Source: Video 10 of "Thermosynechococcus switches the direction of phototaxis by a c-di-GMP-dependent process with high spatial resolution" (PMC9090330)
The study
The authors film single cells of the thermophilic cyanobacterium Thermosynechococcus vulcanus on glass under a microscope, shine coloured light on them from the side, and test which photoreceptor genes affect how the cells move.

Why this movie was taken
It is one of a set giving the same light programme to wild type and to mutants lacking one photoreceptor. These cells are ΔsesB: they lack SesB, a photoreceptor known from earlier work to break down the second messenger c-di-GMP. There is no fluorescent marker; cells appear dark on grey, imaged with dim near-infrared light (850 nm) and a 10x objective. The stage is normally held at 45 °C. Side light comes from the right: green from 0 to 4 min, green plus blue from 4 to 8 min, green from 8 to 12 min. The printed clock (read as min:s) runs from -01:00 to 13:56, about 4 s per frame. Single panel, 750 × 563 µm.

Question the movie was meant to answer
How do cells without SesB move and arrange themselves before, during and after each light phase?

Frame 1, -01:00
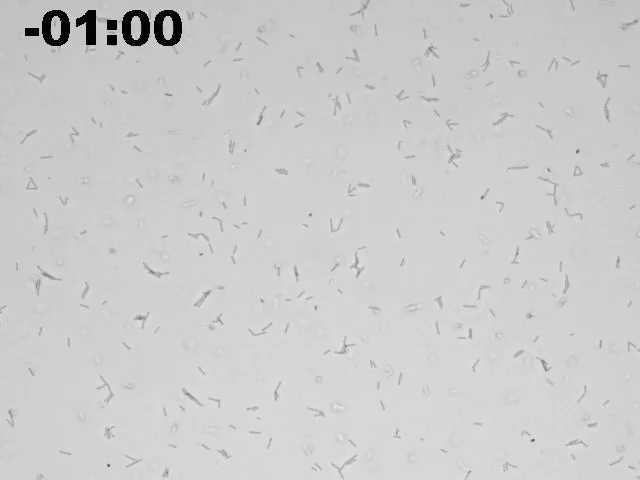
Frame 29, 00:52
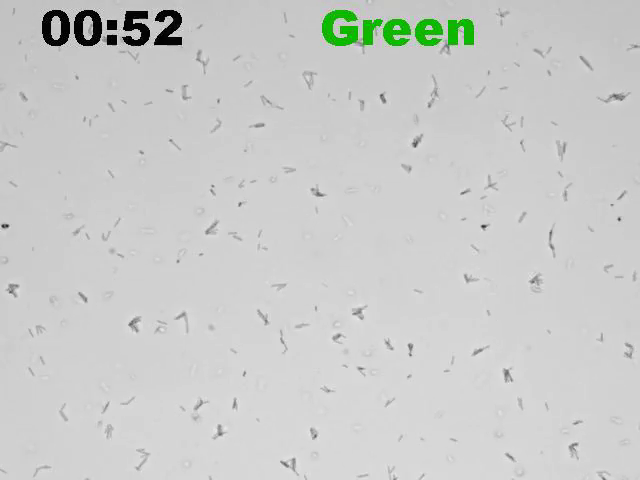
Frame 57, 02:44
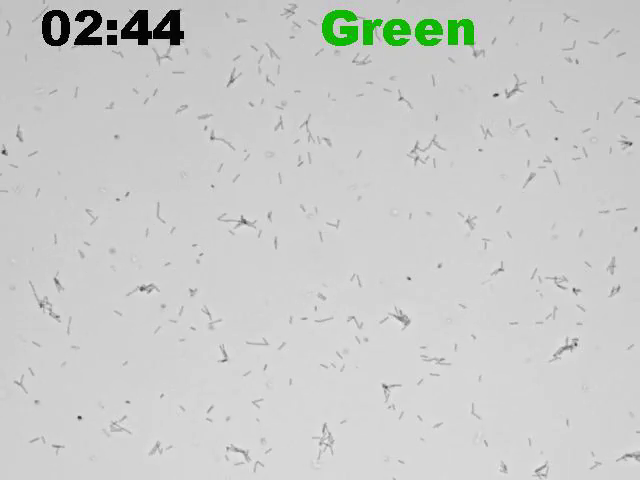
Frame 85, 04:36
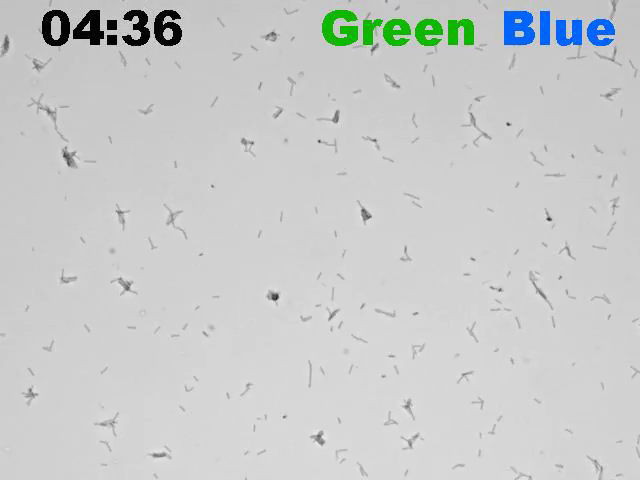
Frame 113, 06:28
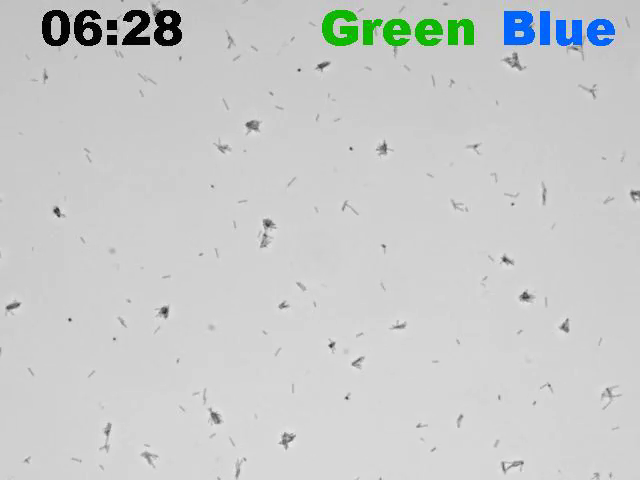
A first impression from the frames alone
Direction inverts under constant green: a brief run away from the lamp, then toward it. Frames: with only green on, groups first shift 15–35 µm away from the lamp (about 00:28–01:12), then move both ways, and a lampward majority builds from about 01:48. The light does not change, so the sign of phototaxis is set by a slow internal variable and not by wavelength alone. From the earlier notes, the matching wild type goes lampward directly and ΔsesC stays mostly backward. Inference: ΔsesB starts with high c-di-GMP and a slower enzyme, perhaps SesC, takes it below a switching threshold. One movie per strain, and c-di-GMP was not measured.

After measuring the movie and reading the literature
Mutant flees green light, then turns towards it
In the one movie of cyanobacteria lacking the photoreceptor SesB, switching on a steady green side light made the cells move away from the lamp for about 45 seconds and then towards it, whereas normal cells, filmed at higher density, went towards it from the start.

What could not be tested comes first. There is one ΔsesB movie, no complemented strain, no green pre-exposure and no c-di-GMP measurement in this mutant. I tried to match cell density between strains and could not: mutant and control ranges do not overlap.

Thermosynechococcus vulcanus pulls itself over glass with type IV pili, towards green light, or away when blue is added. The source paper proposes that c-di-GMP sets the sign, made by SesA and degraded by SesB and SesC. The question is whether cells without SesB first run away from steady green and then turn.

In this movie they do. The population is unbiased until about 28 s after light-on, moves away at up to -29±3 µm/min at 40 s, changes sign at about 80 s and reaches +17±4 by 116 s. At 32-64 s 57% of tracks go back and 15% forward; at 2-4 min 15% and 64%. Of 40 mobile objects followed through the turn, 16 go back and then forward, none in the opposite order, 7 keep going back and 17 do neither clearly; controls show back-then-forward in 5-14%. Stricter linking leaves only 4 objects, so this count rests on looser links. Background and immobile objects exclude drift.

ΔsesC also runs backward at onset and fades to near zero; ΔsesA and four wild-type onsets show no comparable run, and the paper's wild-type on-off kymograph agrees. ΔsesB is also slow after blue is removed: lampward after 120-136 s, against 64 s in wild type.

The best-supported cause, inferred, is that ΔsesB starts above a c-di-GMP threshold and drains below it. The tll1859 phosphodiesterase-domain mutant supports the sign rule: more c-di-GMP and flight from green. Naming SesC as the clearing enzyme is weaker, since ΔsesC also relaxes.

The strongest rival is density or preparation. The two backward-running movies are the sparse ones, and in both the run is weaker in denser patches. Against it, the same sparse ΔsesB cells later go forward. A cold stage is possible, as wild type flees green at 25-35 °C, but pre-light speed and the second slow switch speak against it.

The paper's Fig. 3D plots the inversion, while the text calls ΔsesB 'similar to the WT'. What is new is its description and timing; my searches found no other report. The decisive test is green pre-exposure from all sides before side light, at matched density and logged temperature, with replicates and complementation.

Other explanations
1. Lower cell density or different preparation (about 20%). For: both backward-running movies are the sparse ones (219 and 279 objects against 607-714); neighbour ranges do not overlap; in ΔsesB and ΔsesC the run is weaker where cells are denser (ΔsesB -27.8 to -9.7; ΔsesC -29.1 to -19.4). Against: the same sparse ΔsesB cells later go forward, so sparseness alone does not set the sign. My earlier 60 µm count of sparse WT patches (Video 7 +24±8, n=22; Video 1 +27±10, n=13, and -4±5, n=26) included field-edge objects and is not a valid match; with edges excluded no WT object was sparse enough.
2. Stage not yet warm (about 10%). For: WT goes backward in green at 25 and 35 °C (-7, -19 µm/min) and captions of Videos 8-10 omit temperature. Against: pre-light speed is not lower than WT (45 vs 35 µm/min, a check, includes jitter); the second slow switch after 8 min is not expected from one-way warming.
3. Grouping drives the direction (about 5%): the larger objects also go faster forward later (+0.40 µm/s), so grouping amplifies movement without fixing its sign.
4. Light differed from the label (about 4%): the infrared image cannot show it.
5. Drift, flow or splice (under 1%): excluded.

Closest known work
PMC9090330 (opened, source) is nearest: same movie, kymograph and c-di-GMP model, and steady backward movement in green of tll1859toN. Left as new: describing and timing the transient in ΔsesB, which the text calls similar to WT, and the matching slow return after blue.
PMC5871770 (opened, passages): SesB is a phosphodiesterase and ΔsesB aggregates partly in teal-green light; aggregation, not phototaxis.
PMC5340875 (opened, passages): Synechocystis regains green phototaxis slowly after blue; light history matters, but bias is lost and not inverted.
PMC8609350 (opened, passages): review, no such case found.
PMC8309459 (search opening only): Chlamydomonas sign depends on reactive oxygen species; other organism and mechanism.

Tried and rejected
Drift or flow (rejected). Edge or field effect (rejected). Wild-type onset transient (not found in 4 onsets; Fig. 2F agrees). Density matching (tried, impossible: no overlap; density stays open). Cold stage (unlikely). Strict tracking through the turn gave too few objects (6; 4); looser links gave 40. Results that do not fit perfectly: small pre-light biases in WT Video 7 (-2.2, CI -3.7 to -0.9) and ΔsesA (+2.6, CI 0.9 to 4.3); WT Video 1 is slower (about 8 µm/min) and has 8/56 back-then-forward objects. Automatic speeds are below the paper's hand measurements (WT about 30 µm/min) since all objects are counted. Timing caveats: Video 5 has 72 frames per 4-min phase, so 3.3 s per frame and its a check speeds should be about 1.2 times higher; Video 1's printed clock does not fit its green label, so times there are counted from the label at 4 s per frame. A brief lampward peak in ΔsesB and ΔsesC just after blue is added was seen and not pursued.

